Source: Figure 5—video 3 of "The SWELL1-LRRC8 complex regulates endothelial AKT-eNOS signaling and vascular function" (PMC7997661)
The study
The authors reduce LRRC8A, a subunit of the volume-regulated anion channel in other cell types, in cultured human umbilical vein endothelial cells (HUVECs) and delete it in mouse endothelium, then test channel currents, signalling, responses to mechanical stimuli and vessel function.

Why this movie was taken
It is part of the laminar shear flow test. HUVECs were transfected twice with siRNA against Lrrc8a, moved to a flow-chamber slide, and kept under constant laminar flow at 15 dynes/cm2 in a microscope stage incubator. Flow runs from left to right. Videos 1 and 2 show cells given control siRNA; video 4 is another siLrrc8a recording. Single bright-field panel, no fluorescent marker. Images were taken every 20 min for 24 h; the printed labels run from Timepoint 1 to Timepoint 73. Many file frames are repeats (about 74 distinct). Scale bar 275 µm.

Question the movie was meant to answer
How do endothelial cells with reduced LRRC8A behave under laminar shear flow over 24 h, in shape, orientation and movement?

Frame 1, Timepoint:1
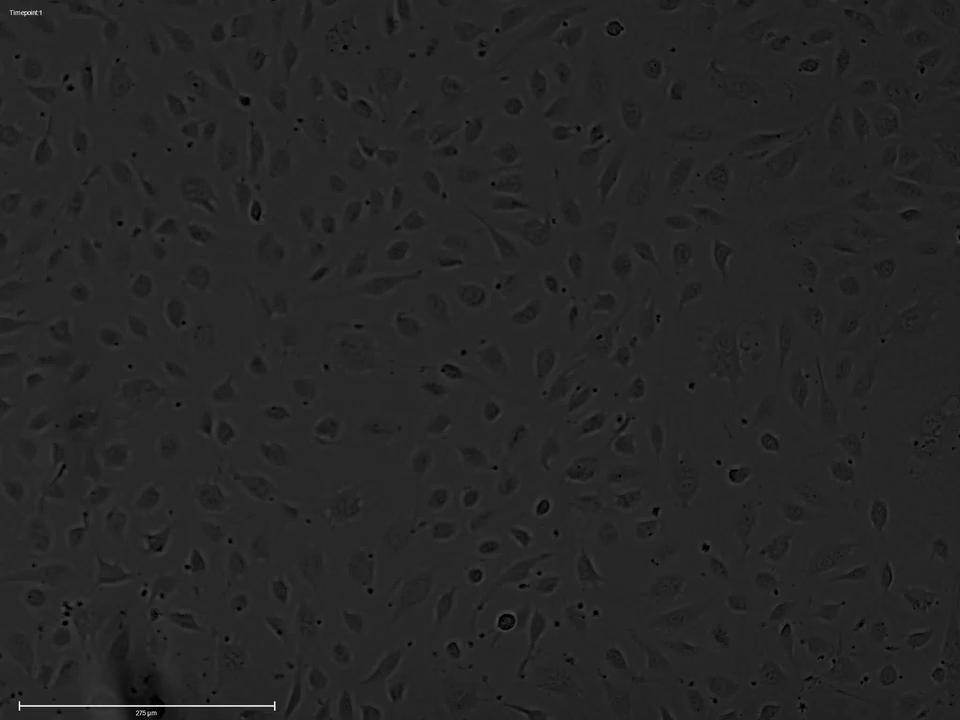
These are human umbilical vein endothelial cells, the lining cells of a vessel, now facing a steady 15 dynes/cm2, an artery-like shear. In other work, endothelial cells sense this drag through the junctional PECAM-1/VE-cadherin/VEGFR2 complex, integrins, Piezo1 and the glycocalyx. Rho-family GTPases then rebuild actin fibres and adhesions, and over roughly 12 to 24 h healthy cells elongate and usually align with flow. LRRC8A is an essential subunit of volume-regulated anion channels, which in other cells release chloride and organic osmolytes on swelling. Here siRNA has been used to lower it, to ask whether the cells still adapt in shape, direction and movement; the frame itself cannot show how complete the knockdown is.

At the start the population has no common axis. Compact oval or polygonal cells sit among spindle-shaped ones whose tapered processes point in many directions, many across the flow, and a few broad, flat, granular cells are spread between them. Unstained contrast comes mostly from the thick region around the nucleus, so the apparent gaps may be covered by thin lamellae, and confluence is uncertain. A few rounded, refractile cells are probably dividing or loosening, and small dark bodies are probably dead-cell fragments. This is the unaligned baseline.

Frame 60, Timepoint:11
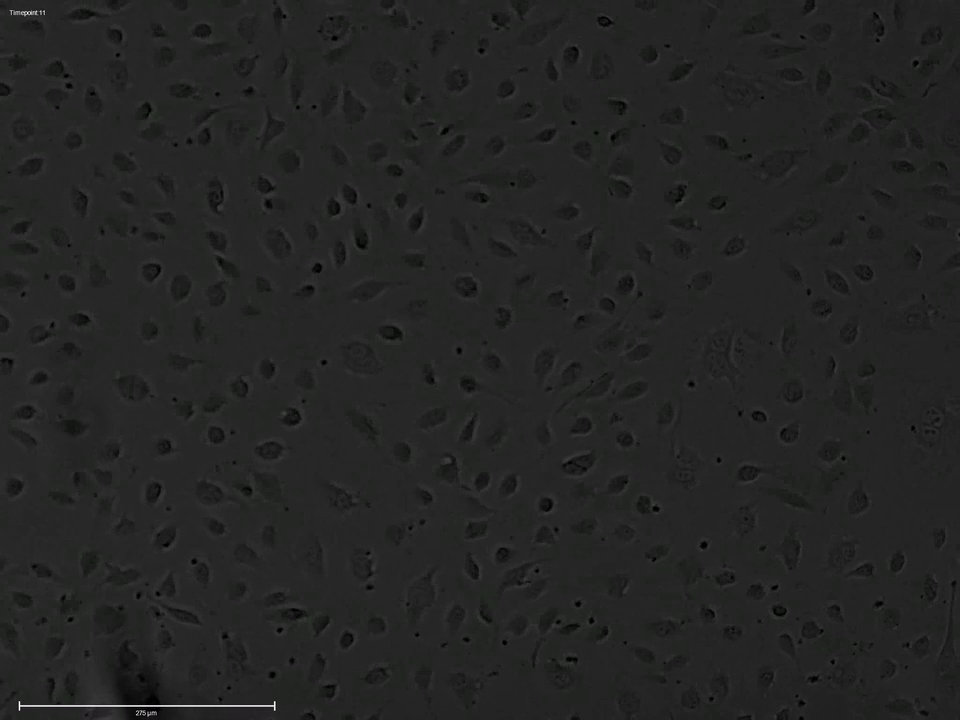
Over these 10 intervals, about 3 h 20 min, the cells become more compact and lose their slight crosswise bias, the first step toward the flow axis. Many have pulled in long processes, leaving oval or teardrop bodies with better-defined edges: median length-to-width falls from about 1.8 to 1.7. Elongated cells lying steeply across the flow drop from about 39% to 29%, while those within 30° of flow rise from about 27% to 42%, so axes are still widely mixed.

In other HUVEC work, shear-driven polarization depends on Rho and Rac but not Cdc42 (Wojciak-Stothard and Ridley, cited in PMC5708838). Early Rho contractility is therefore a plausible cause of the compaction, though unseen here. Some sharper contrast could be focus, and nothing here isolates LRRC8A loss or a change in cell volume.

Cells shuffle locally with no net displacement along the flow, while the broad granular cells stay nearly in place, probably held by extensive adhesions. One upstream spread cell contracts into a dark, coarse, refractile ball for about 40 min, then is gone with no daughters, consistent with death and detachment. Most cells remain attached, so shear is not stripping the layer.

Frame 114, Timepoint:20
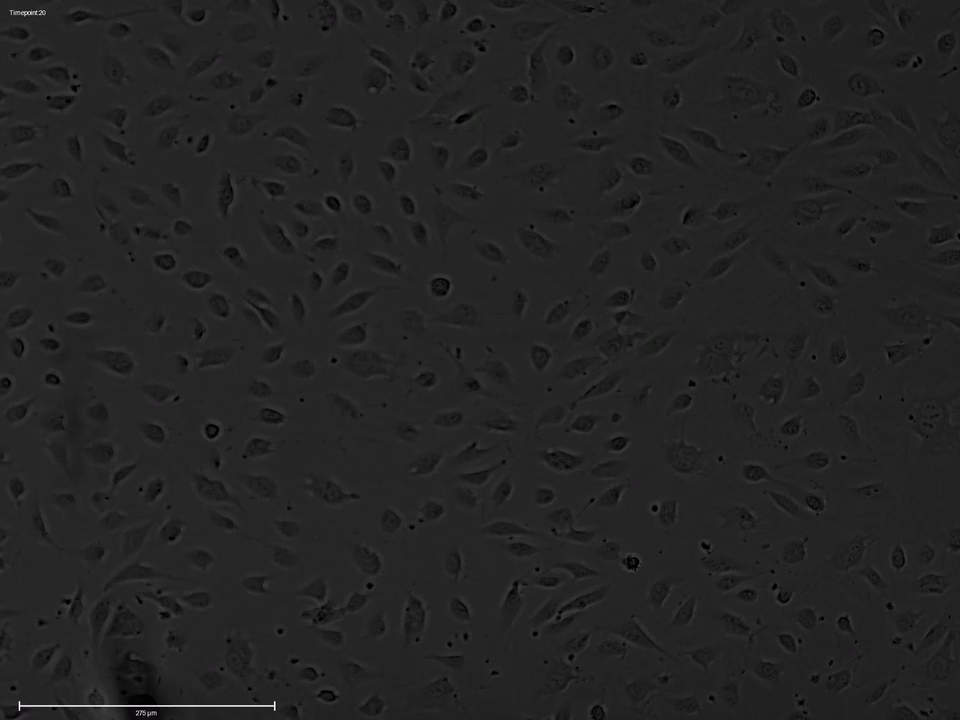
The cells are leaving the compact phase, and they turn toward the flow as they re-extend over these nine intervals (3 h). Many oval bodies have become spindles or teardrops, and median length-to-width rises from about 1.7 to 1.9. At the same time the share of elongated cells within 30° of flow climbs from about 42% to 53%, and those steeply across it halve to about 14%. Elongation and alignment are thus advancing together, although many cells remain oblique. Rac-driven protrusion and new adhesions probably power this, and neighbours lying side by side on a shared slant suggest that contacts set local order.

Movement is still local shuffling with no net displacement up or down the flow, and most broad granular cells barely shift. Knockdown cells therefore retain motility, shape change and an early directional response, but this movie alone cannot say whether LRRC8A loss slows it.

One upstream-side cell becomes coarsely granular, condenses into a dark clump and is gone by the end, consistent with death and detachment. Separately, a mid-field cell stays rounded for about the last hour, perhaps in mitosis or weakly attached; no division is seen.

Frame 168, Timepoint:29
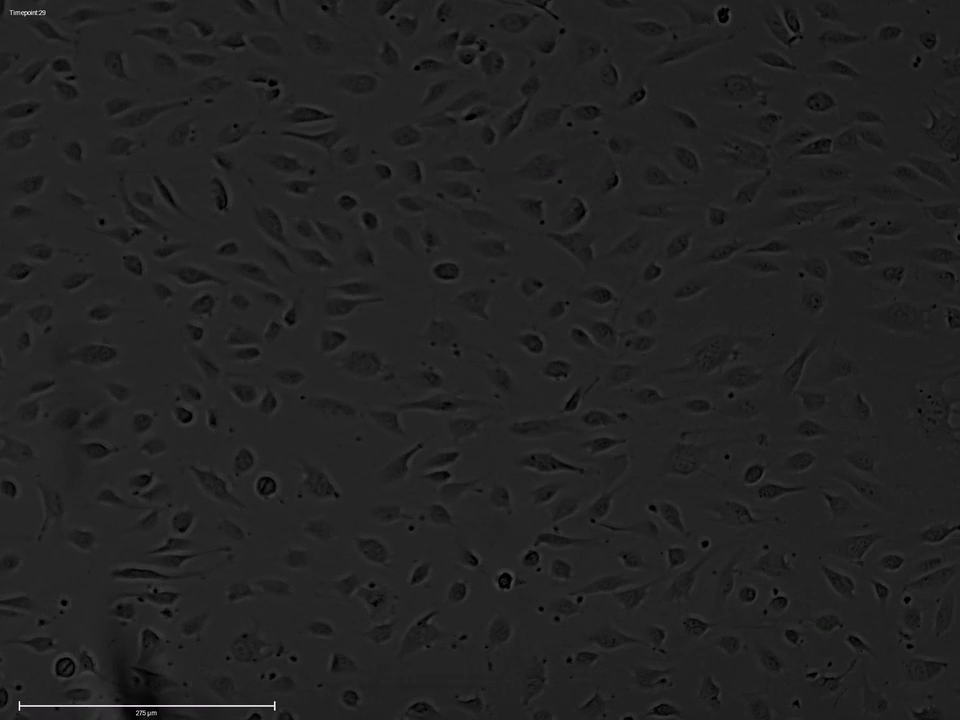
Flow alignment is now strengthening across the knockdown layer. Over these 3 h (about 9 h 20 min into the recording), the share of elongated cells within 30° of flow rises from about 53% to 65%. The gain is clearest in the central, upstream and lower areas, where spindles stack side by side with long processes parallel to flow. Mean length-to-width hardly changes, so most of this step is turning rather than stretching. Actin bundles and adhesions are probably being rebuilt along the shear direction, with neighbour contacts reinforcing that order. Oblique cells remain, so reduced LRRC8A has not prevented alignment here; whether it alters its pace needs the controls.

The cells also still enter mitosis under shear. One upstream cell goes from spread to rounded, then shows a dark bar across its middle, probably a metaphase plate; near the lower upstream edge a spindle rounds within one interval and shows a similar bar. Neither has divided yet. Two other cells, one lower central and one at the upper edge, contract into ragged, blebbed dark bodies that look more like dying cells. By contrast, the mid-field cell suspected of mitosis shows no division and is now slightly oval, weakening that reading. Another compact cell stays round throughout, more suggestive of poor spreading.

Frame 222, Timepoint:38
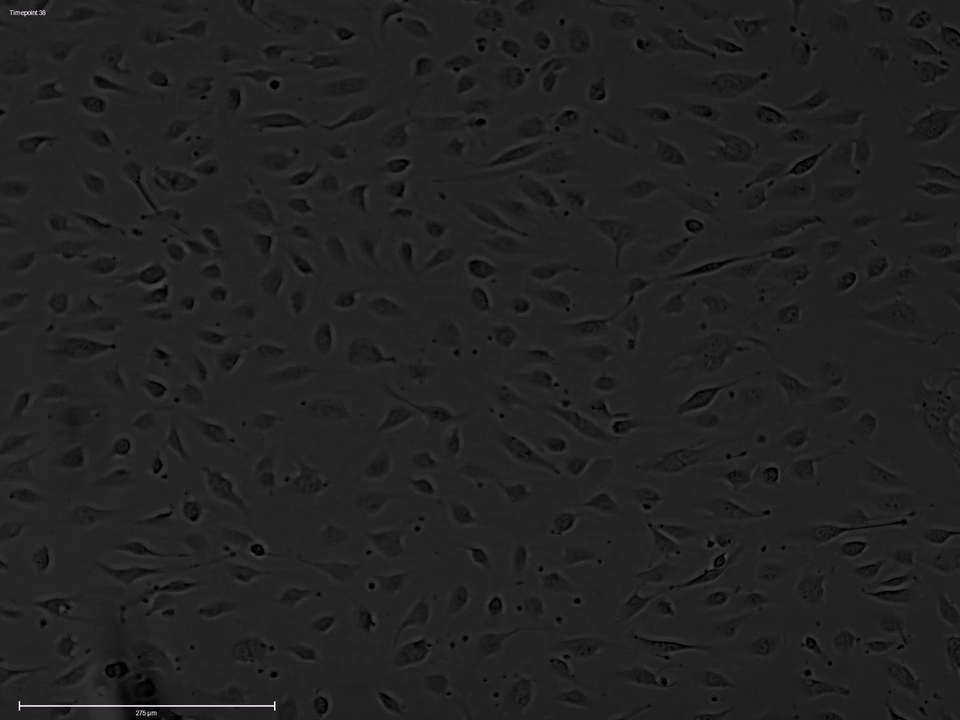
Flow-directed order in the knockdown layer is reaching a plateau, with local gains offset by local losses. Over these 3 h, cells in downstream and upper upstream areas draw out into long, thin spindles along flow or at a shallow slant to it. In the centre, by contrast, many cells shorten into ovals or teardrops, and a cluster of neighbours now points across or obliquely to flow, so the layer as a whole gains little. Alignment at this stage is therefore probably a reversible balance, with the shear cue competing against protrusion, contractility and neighbour contacts. This recording alone cannot attribute the patchiness to LRRC8A loss.

A slight bias against the flow appears in cell movement: 49% of tracked cells shift upstream by more than 5 µm and 37% downstream.

Rounded cells meet different ends. The upstream cell with the metaphase-like bar divides within one interval; its two dark daughters flatten and separate beside a broad granular cell. The barred cell near the lower upstream edge is instead gone by the next image with no daughters, so it probably detached in mitosis. A neighbouring star-shaped cell then rounds, shows a bar, and splits within about an hour of rounding; its daughters stay compact. The two ragged bodies also disappear. Knockdown cells can thus divide under shear, but rounding carries a risk of loss.

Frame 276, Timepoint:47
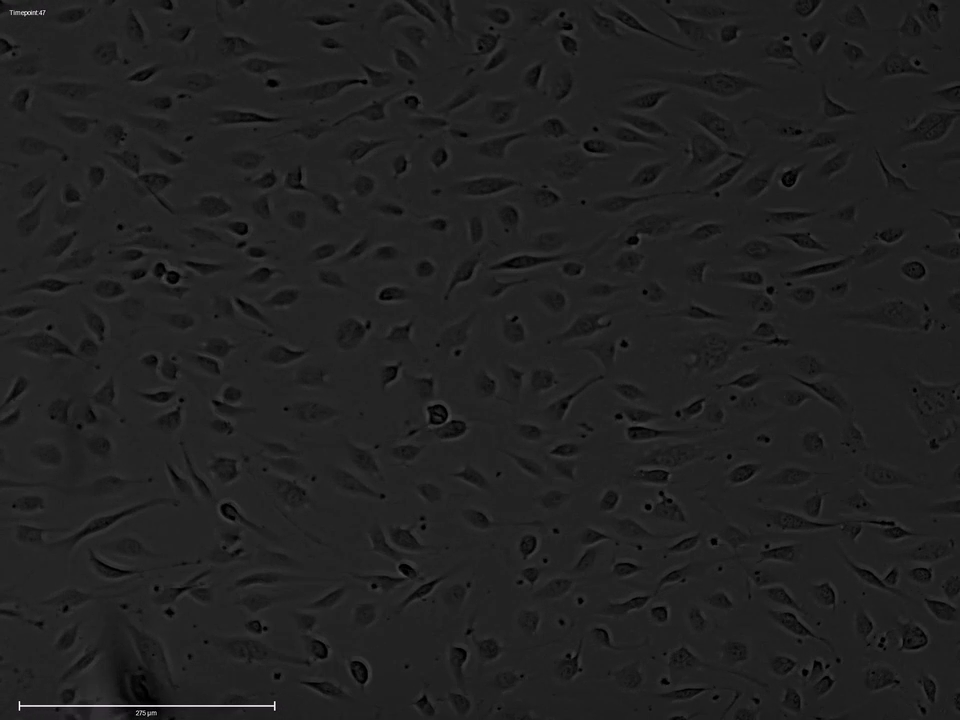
The knockdown layer now shows a collective bias against the flow: over these 3 h (about 15 h 20 min in), the median tracked cell moves about 10 µm upstream, with 53% going upstream and 33% downstream, while specks stuck to the slide do not move. In other work, confluent HUVECs under shear place their Golgi upstream of the nucleus (PMC3798183), so planar polarity probably drives this. One compact, refractile cell with a thin downstream process goes the other way, about 150 µm downstream; flow may be pushing a weakly attached cell.

Flow order stays at a plateau. The central cluster that pointed across flow partly disperses, but some downstream cells converge at steep angles, so protrusion and neighbour contacts probably keep reorienting cells against the shear cue.

A downstream spindle pulls in its processes, rounds, splits within roughly 40 min, and the daughters then flatten. An upstream teardrop cell rounds for more than an hour before splitting; its daughters are still compact at the end, so re-spreading varies between cells. Two other rounded cells show no division: one downstream, and one mid-field that appears only at the end and could be mitotic, dying or loosening. Broad granular cells move least. None of this isolates an LRRC8A effect.

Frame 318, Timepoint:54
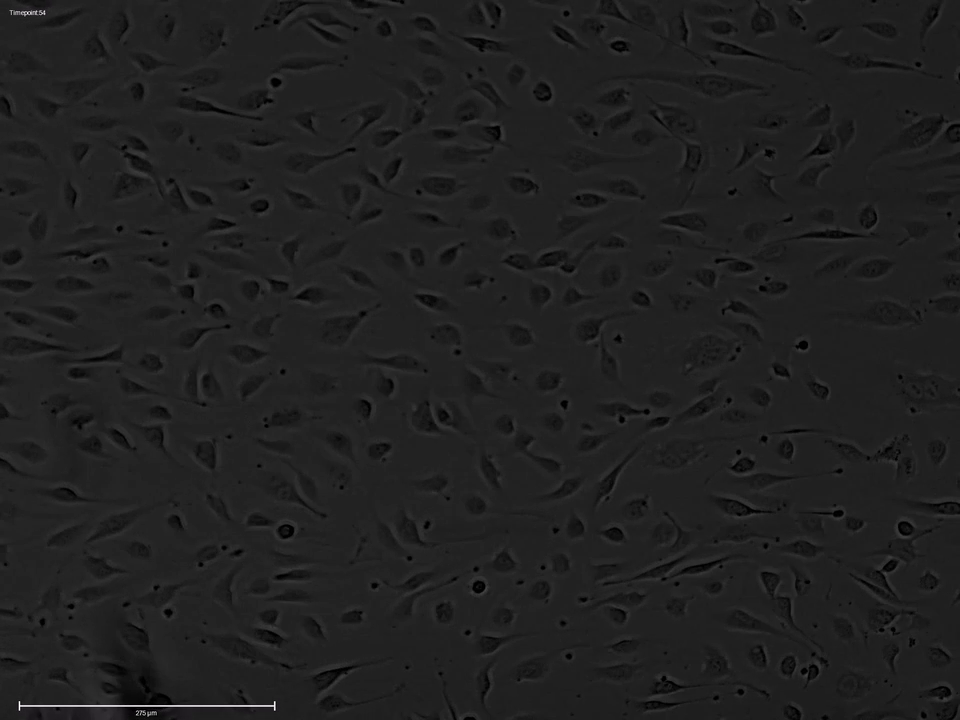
The knockdown layer keeps dividing and creeping against the flow, while its alignment stops improving. About 57% of tracked cells shift upstream and 30% downstream, with a median of about 10 µm in 2 h 20 min. About two thirds of elongated cells lie within 30° of flow, no more than at the last note: long spindles run near the flow axis in upper upstream and downstream areas, but ovals and oblique cells persist, most of all in the centre.

The mid-field cell that had just rounded was mitotic: it remains a smooth sphere for about one interval, splits within the next 20 min, stays compact for about another hour, and has flattened into adjoining cells by the end. The still-round upstream daughters from the earlier division also flatten and move apart. Cells at this stage of knockdown can therefore still rebuild adhesions after division.

Rounding does not always lead to division. An oval cell near the lower upstream edge re-spreads with no split seen. Another draws in its tail, rounds and moves roughly 60 µm downstream, probably weakly adherent and pushed by flow. Downstream, a spread cell breaks into a coarsely granular clump and is gone 20 min later, probably dead and detached. Broad granular cells move slowly; two creep upstream like their neighbours.

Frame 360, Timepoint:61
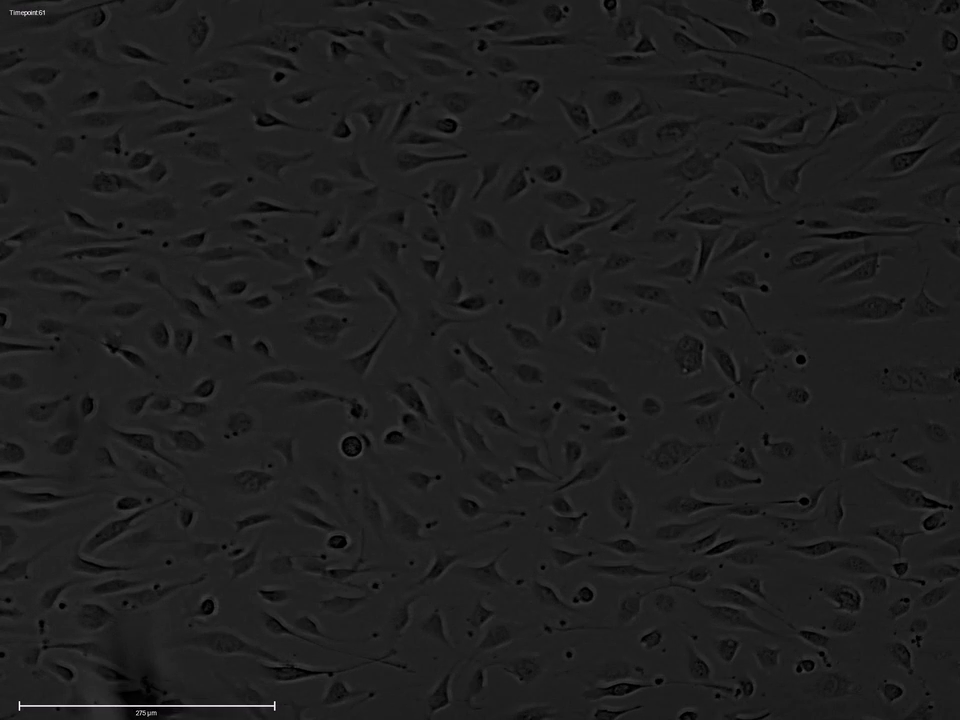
About 20 h into flow, the knockdown layer still shuffles its order rather than settling on the flow axis, and still creeps upstream: 58% of tracked cells move against the flow and 26% with it. Spindles lie mostly along flow in both upstream and downstream areas, while the centre lags, keeping compact ovals and oblique cells. There, one curved cell lengthens steeply across the flow until its tip meets a neighbour's, so contact and traction can probably still override the shear cue. Beside it, a broad granular cell retracts its tapered process and becomes compact.

Adhesion is also being lost or renegotiated. A dark, ragged clump condenses beside another granular cell, draws out into a spindle, then contracts again, moving about 50 µm downstream; its re-extension makes a living, contracting cell likelier than a dying one. Close to it, an unusually large cell rounds up late and is spherical for the last 20 to 40 min, shifting slightly downstream; it may be mitotic or loosening, and no split is seen. Near the upper downstream edge, another cell rounds into a sphere and is gone 20 min later without daughters, consistent with detachment. A persistently round cell creeps another 55–60 µm downstream, against the trend of its spread neighbours.

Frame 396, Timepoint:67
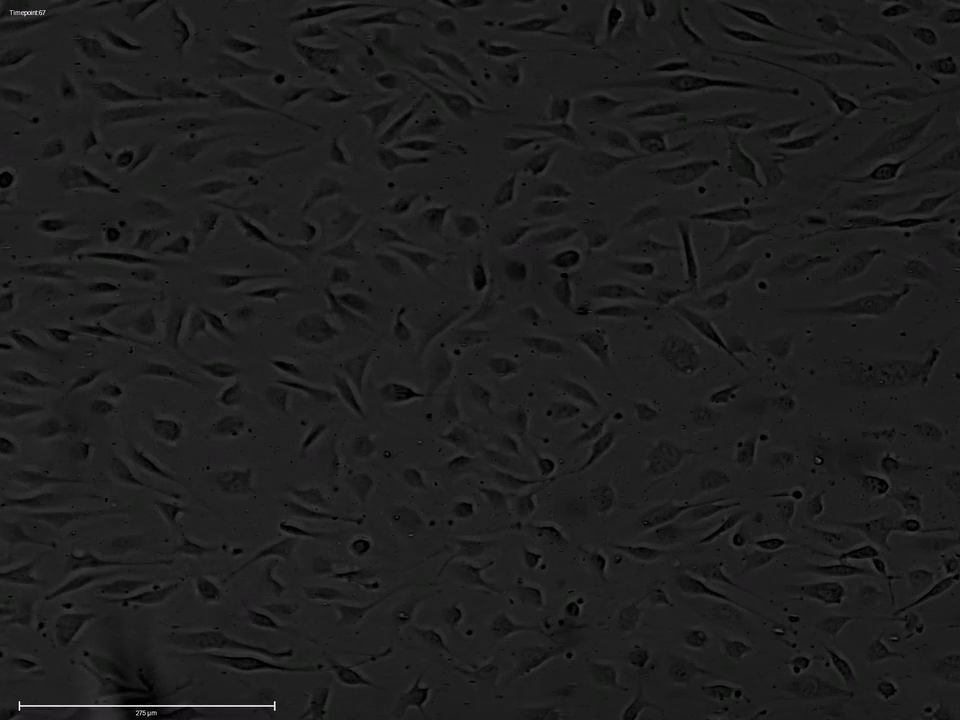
The knockdown layer is still locally dynamic at about 22 h, with adhesion being lost and regained while order stays patchy. The unusually large sphere vanishes within one 20-min interval with no daughter pair left in place, so detachment is likelier than division. A second upstream cell goes from spindle to sphere, stays round for about 40 min, then is also gone, leaving an oval neighbour. The ragged clump nearby settles as a dark, attached spindle, so contraction there was survivable. The persistently round cell moves only about 25 µm downstream, whereas 60% of tracked cells shift upstream.

Shape change continues most strongly upstream, where cells thin into longer spindles. Shear still does not dictate every axis, however. Upper spindles lie near flow, but a group of upstream neighbours lengthens into a fan across or oblique to it, and a downstream cell thins into a blade across the flow for nearly the whole 2 h. The earlier tip-to-tip pair has come apart, so such contacts are probably temporary traction points. The scattered specks and blurred shadows in the last frame are probably material carried in the medium, not sudden death.

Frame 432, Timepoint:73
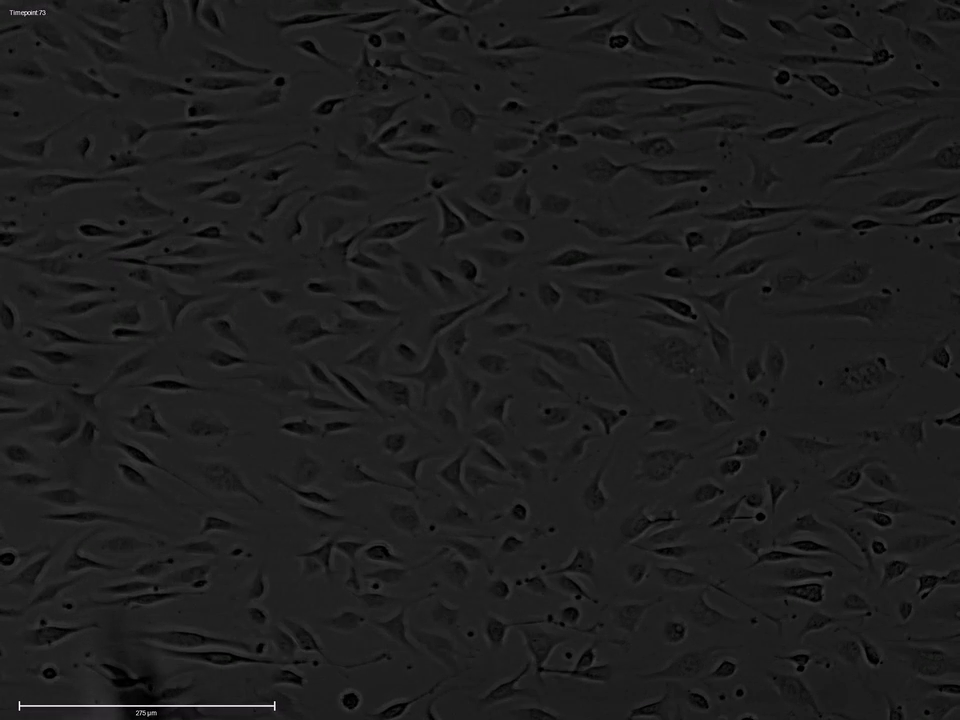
By 24 h the knockdown layer has partial flow alignment that still turns over. About three quarters of elongated cells now lie within 30° of flow, and cells have lengthened further, above all upstream. The crosswise blade shortens from one end into a compact body in the last 40 min, and the upstream fan breaks up as more spindles there lie near flow. Central cells still form triangles and oblique bodies, with length-to-width near 2 against 2.8 upstream, so neighbour traction probably keeps competing with shear. The upstream creep has faded.

Attachment is equally unsettled. In the upper downstream area two spindles round up one after the other; each becomes a sphere in a single image and is gone 20 min later with no daughters visible, consistent with detachment. A flat star-shaped cell left where one stood was already its neighbour, so re-spreading is unlikely. The creeping round cell now looks oval with pointed ends, perhaps regaining adhesion. Near the upper edge several cells are rounded at the end, one newly so with a dark centre; it may be mitotic, but none has visibly divided.

Overall, cells with reduced LRRC8A elongate, divide, migrate and partly align without wholesale stripping. Any deficit or delay requires comparison with the control movies.

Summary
Endothelial cells sense shear through junctional complexes, integrins, Piezo1 and the glycocalyx (known from other work), then rebuild actin and adhesions. At 0 h (Timepoint 1) the Lrrc8a-siRNA layer mixed ovals, polygons and spindles with a slight crosswise bias. By 3 h 20 min (Timepoint 11) cells were more compact, probably through early contractility, and the crosswise bias had gone. Re-extension and alignment then advanced together: 53% of elongated cells lay within 30° of flow at 6 h 20 min (Timepoint 20) and 65% at 9 h 20 min (Timepoint 29). From 12 to 22 h order sat on a plateau, gained and lost locally as neighbour contacts probably competed with shear, and it reached about 74% at 24 h with an oblique centre. From about 10 h cells also crept against the flow, roughly 40 µm in all. Some cells divided and re-spread, several rounded cells vanished, and most stayed attached.

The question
The movie answers this for one field: cells treated with Lrrc8a siRNA elongate, migrate with a weak upstream bias, and align with flow partially. Timepoint 1 gives the baseline, 20 and 29 the main turning phase, 47 and 61 the plateau, and 73 the greatest order. Measured the same way, the two control fields (videos 1 and 2) start turning at a similar time (58–59% within 30° at Timepoint 20) but go further, to about 90% at 24 h, with longer cells (length-to-width 2.7–2.8 against 2.4). The second knockdown field (video 4) reaches 77% and 2.5. So onset is not clearly delayed; the plateau is lower and less uniform. Controls also creep upstream sooner and farther, about 85–105 µm against 25–40 µm. This fits a weaker flow response when LRRC8A is reduced, but there are only two fields per group, and the knockdown fields start with about 30% fewer cells. Knockdown depth and channel activity are invisible here.

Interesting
1. Alignment is a mosaic: at Timepoints 61 and 73 aligned spindles border a disordered centre, whereas control fields are more uniform. Local contacts, density or uneven knockdown could set the patches. I am confident of the pattern, unsure of the cause. Test by mapping orientation against density, VE-cadherin and per-cell LRRC8A staining, with local shear measured by beads.

2. The layer creeps upstream, and knockdown fields do so less than controls although their cells move at least as fast, so direction rather than motility seems weaker. Confluent HUVECs polarize against flow (PMC3798183), and in lymphatic endothelium the direction of migration depends on density (PMC13731646), so sparse plating could explain it. Test with density-matched fields, Golgi position relative to the nucleus, and rescue. Broad, granular cells move least: some hold still and others creep upstream at about 7 µm/h. They may be senescent or polyploid, which is a guess.

3. Rounding has several outcomes: division with re-spreading, re-spreading without division, downstream creeping, or disappearance, once apparently in metaphase. Mitosis needs volume and adhesion control, so LRRC8A could affect these odds. The divisions are fairly certain; detachment is inferred at 20-min sampling. Test with faster imaging, H2B and death reporters, and outcome counts in control, knockdown and siRNA-resistant rescue cells, with and without flow.

